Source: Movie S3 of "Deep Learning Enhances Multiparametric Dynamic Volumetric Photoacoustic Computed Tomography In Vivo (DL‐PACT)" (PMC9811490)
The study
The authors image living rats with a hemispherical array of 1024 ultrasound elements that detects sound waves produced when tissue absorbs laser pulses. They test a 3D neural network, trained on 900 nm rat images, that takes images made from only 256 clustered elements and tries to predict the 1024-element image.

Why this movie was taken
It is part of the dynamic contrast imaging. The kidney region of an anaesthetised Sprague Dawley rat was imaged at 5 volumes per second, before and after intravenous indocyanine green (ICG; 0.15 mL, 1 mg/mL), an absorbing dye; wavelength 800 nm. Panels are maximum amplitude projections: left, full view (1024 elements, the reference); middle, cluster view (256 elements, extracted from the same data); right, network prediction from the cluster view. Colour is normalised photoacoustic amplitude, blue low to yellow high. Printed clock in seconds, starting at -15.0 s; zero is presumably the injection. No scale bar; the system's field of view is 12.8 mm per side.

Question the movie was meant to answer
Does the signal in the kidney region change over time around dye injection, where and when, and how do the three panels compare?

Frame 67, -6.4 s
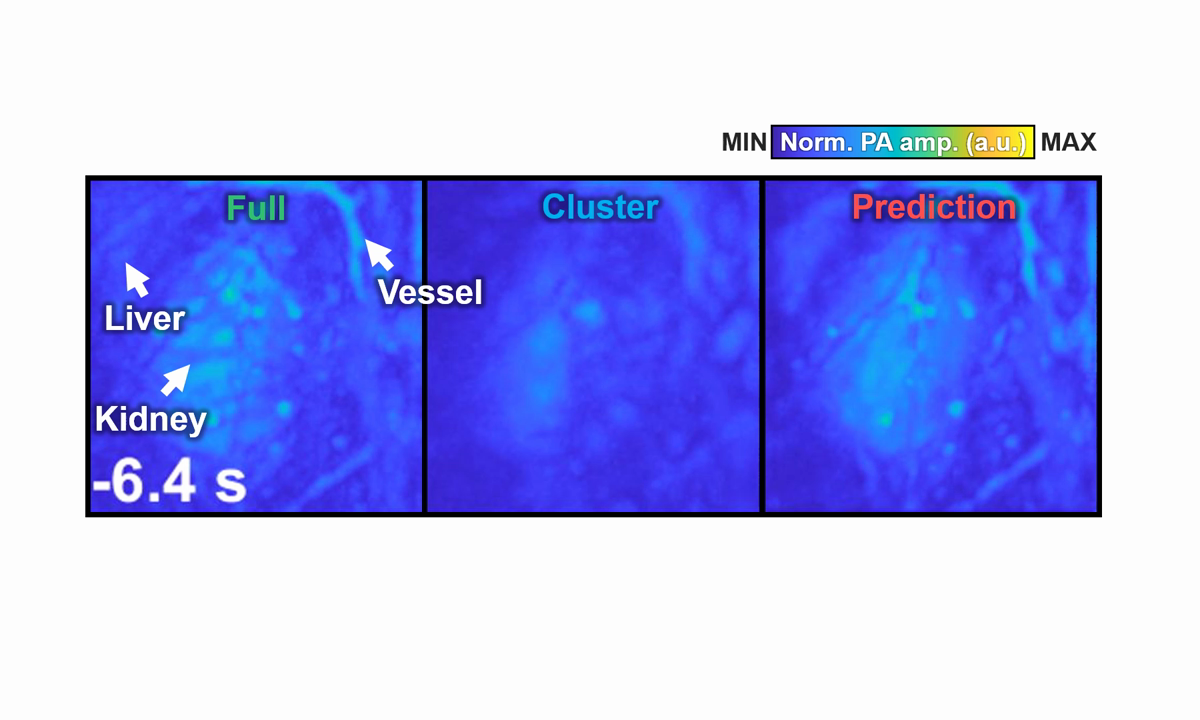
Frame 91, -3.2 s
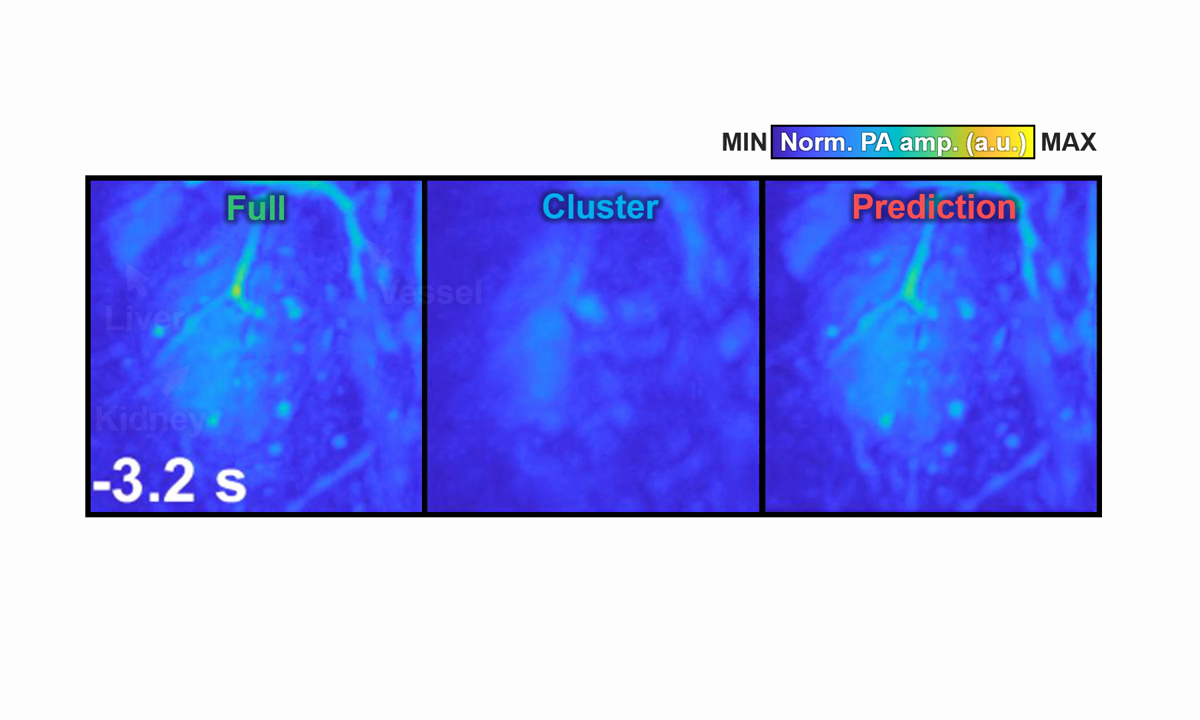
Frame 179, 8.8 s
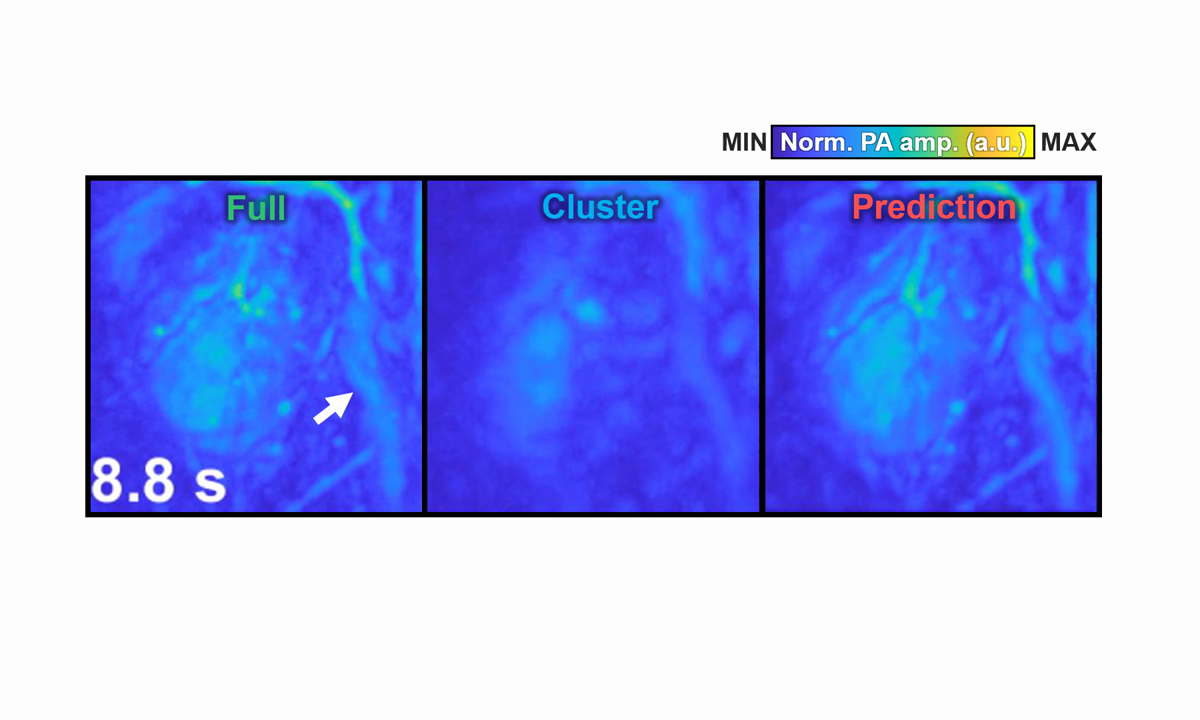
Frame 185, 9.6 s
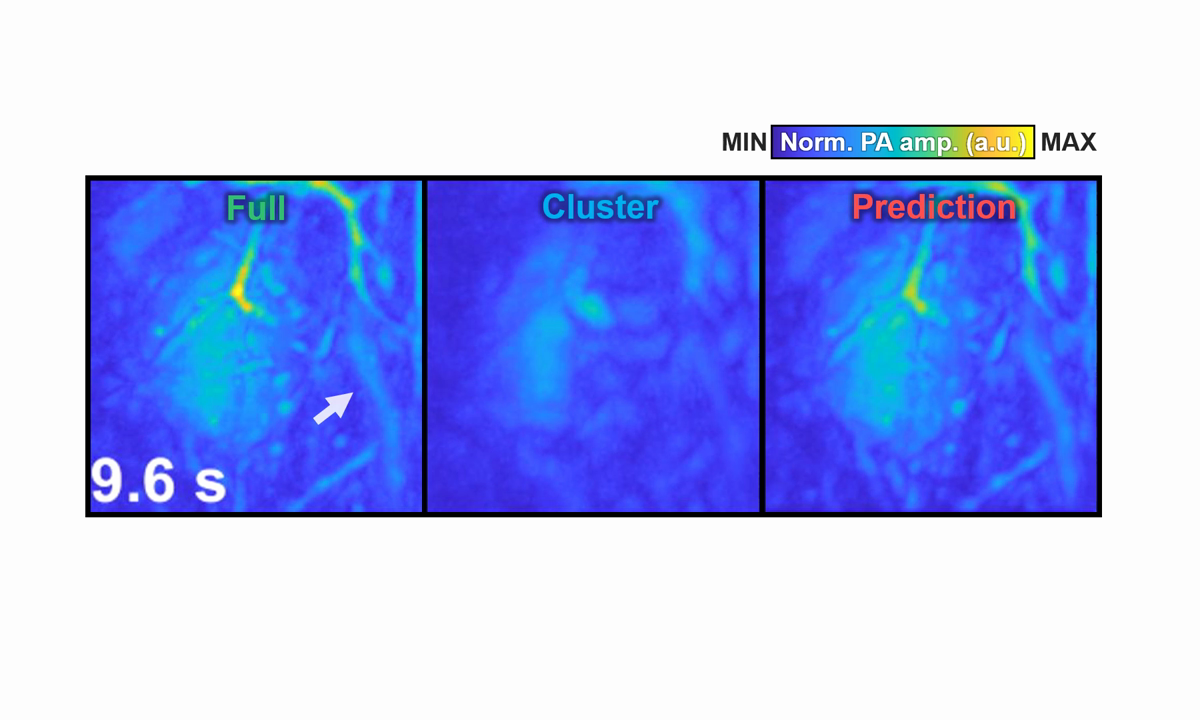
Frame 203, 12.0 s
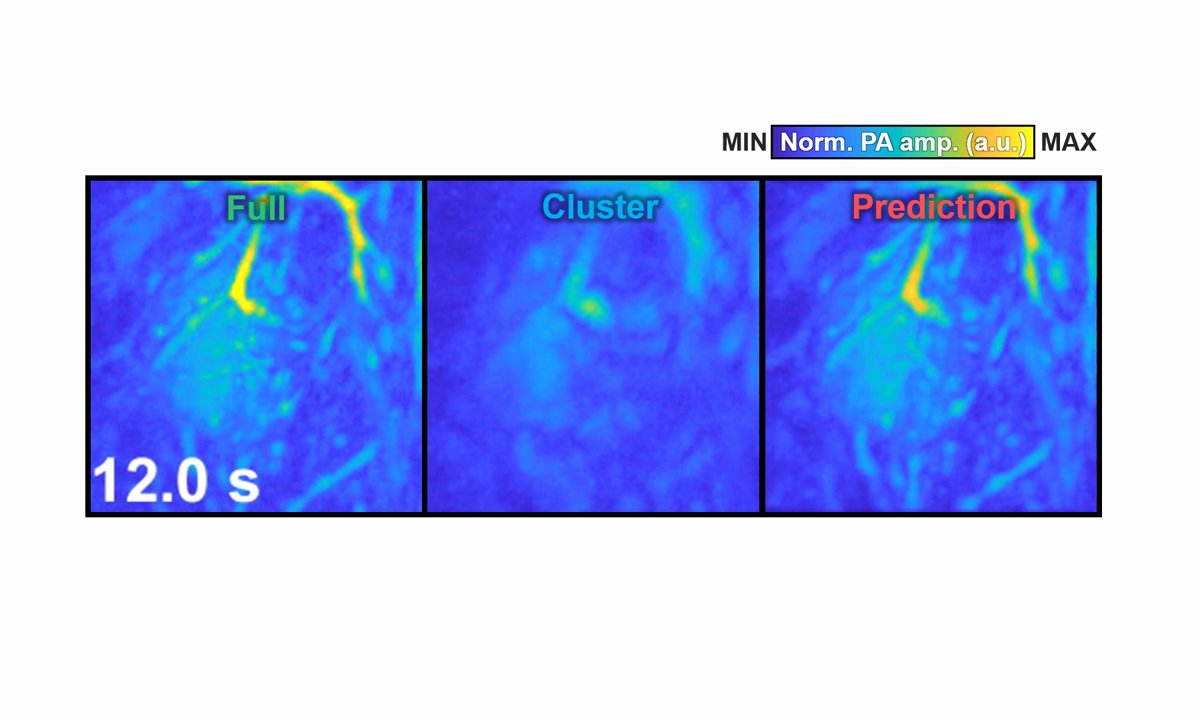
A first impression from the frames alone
Kidney bands during breaths may be errors in the reference, so the prediction's smooth kidney need not be a failure. Seen: transverse bands cross the kidney in the full view at -9.2, 11.0, 43.4, 51.0 and 65.2 s, but are absent or much smoother in the prediction and not clear in the cluster view. Losses of the fork are, by contrast, largely followed by the prediction. The notes took the smoothing as lost detail. Inference: if a 1024-element volume is assembled from several laser shots, tissue moving between shots would be combined inconsistently and could produce bands, whereas a 256-element subset from fewer shots would have less of this error. The background does not say how elements are read out. The other explanation, that the bands are real vessels the cluster cannot resolve, remains open.

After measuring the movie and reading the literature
Some breaths band the reference kidney image alone
In a minority of breaths in this rat kidney movie, the reference image, built from four laser flashes, shows shifted vessels and bands across the kidney while the network and its input stay nearly still, so a smooth prediction in those volumes is not clear evidence of network failure.

What cannot be tested here comes first. The movies are projections, with no data from the separate laser pulses, so ghosts cannot be separated from displaced anatomy and the network cannot be rescored by pulse. One refuter, bands at a fixed position, was partly met: band patterns recur in similar places (median r 0.49).

When this anaesthetised rat breathes, the kidney and the forked vessel beside it move by a fraction of a millimetre. In some breaths the full view shows transverse bands across the kidney and the prediction does not. Band energy rose above 1.2 times baseline in 21 full-view frames and in no prediction or cluster frame. Three of the five listed times pass; 51.0 and 65.2 s do not. Disturbance recurs at about 0.80 Hz, as breathing does, and bands occur before the dye.

Most breath disturbance is shared: full view and prediction correlate at 0.83. The mismatch is a minority, 14 of 59 disturbed full-view frames with a quiet prediction, while 0 of 38 prediction-disturbed frames had a quiet full view. In 17 band frames the full-view fork moved in all 17. The cluster fork was still in 9 and the predicted fork in 11, so the network's input was not always at rest. The predicted liver also dims in band frames. The cluster can show motion: in 35 other frames its fork moved a median of 2.0 pixels.

The paper's hardware offers a cause. A full volume takes four laser pulses; the cluster is channels 1-256, which can be read together. That the cluster pulse fell outside the motion is inference, and timing did not reveal pulse order. The heart movie agrees: many full-view frames between rest and full displacement lose about 15-25% of vessel sharpness, and single-pulse images do not, though a few fully displaced frames stay blurred. In the second kidney movie 18 of 39 full-view disturbances have a quiet prediction, the converse holds in 5 of 29, and bands were not seen.

The paper already says four-pulse acquisition causes motion artefacts, blames heartbeats and says respiration artefacts were removed. Its kidney movie indicates that some remain, while Figures 3 and S12 use the full view as truth at all time points. The claim I keep covers this movie: in some breaths the smooth prediction is not clear evidence of failure. The prediction is not shown to be correct, and it does smooth some displaced volumes. This is a caution for benchmarking of a known kind, not new biology.

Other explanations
(1) Real vessels or boundaries that the breath moves into the projection, seen only by the other 768 elements: about 0.3 as main source of the bands. For: repeatable positions; cluster solid angle 0.31 pi against 1.17 pi. Against: the fork, whose motion the cluster can show, moves in the full view but not the cluster in 9 of 17 band frames. Not excluded by projections. (2) Lower sensitivity of the cluster and network to small shifts, without any pulse mismatch: about 0.1-0.15. For: only 14 of 59 disturbed full frames are quiet in the prediction, and band-frame shifts are small (1.4 px). Against: several zero-shift cases at correlation 0.99-1.00, and the heart-movie sharpness loss. (3) Network smoothing: real in some displaced volumes (band energy 0.83 at -6.4 s), but in band frames the input lacks bands as well. (4) Dye arrival: under 0.03; bands occur before injection. (5) Compression, labels, dropped frames: under 0.03; other panels in the same frame are unaffected. (6) Heartbeat, which the paper names: minor here, as the periodicity is 0.80 Hz and heart rate is about 6 Hz in Figure 5; aliasing at 5 Hz sampling was not tested separately.

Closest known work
Nearest: PMC9811490 (the source, opened). It states the four-pulse motion artefact for heartbeats and says respiration artefacts are removed. Left as new: a count in its own kidney movie of breath-timed reference disturbance absent from the single-group input (14 of 59), with directional bands (21 frames). PMC5974565 (opened): general statement that intraframe motion blurs optoacoustic images while interframe motion does not; no network or multiplexed reference. PMC10798269 (opened in passages): sequential acquisition of a changing object makes rotating-gantry photoacoustic reconstruction difficult; different scanner. PMC12767131 (opened in passages): same array, 4:1 multiplexing and 5 Hz limit; keyword search for motion and respiration returned no discussion. PMC10327245 (opened in passages): single-shot array avoiding sequential acquisition; not about breathing.

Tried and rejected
Breath-phase folding and band-triggered averages did not reveal pulse order. Fixed band position, a stated refuter, was partly met. Linear frame-to-clock conversion was off by up to about 0.4 s and was replaced by anchor times; times in a check are therefore approximate. A full-grid registration gave no output and was rerun on selected frames; band frames were selected from the full view, which favours finding motion there, so the reverse count (0 of 38) was used as a check. The brain movie was rejected as a negative control. Not done: breath-split scoring of the network, per-pulse reconstruction, phantom.

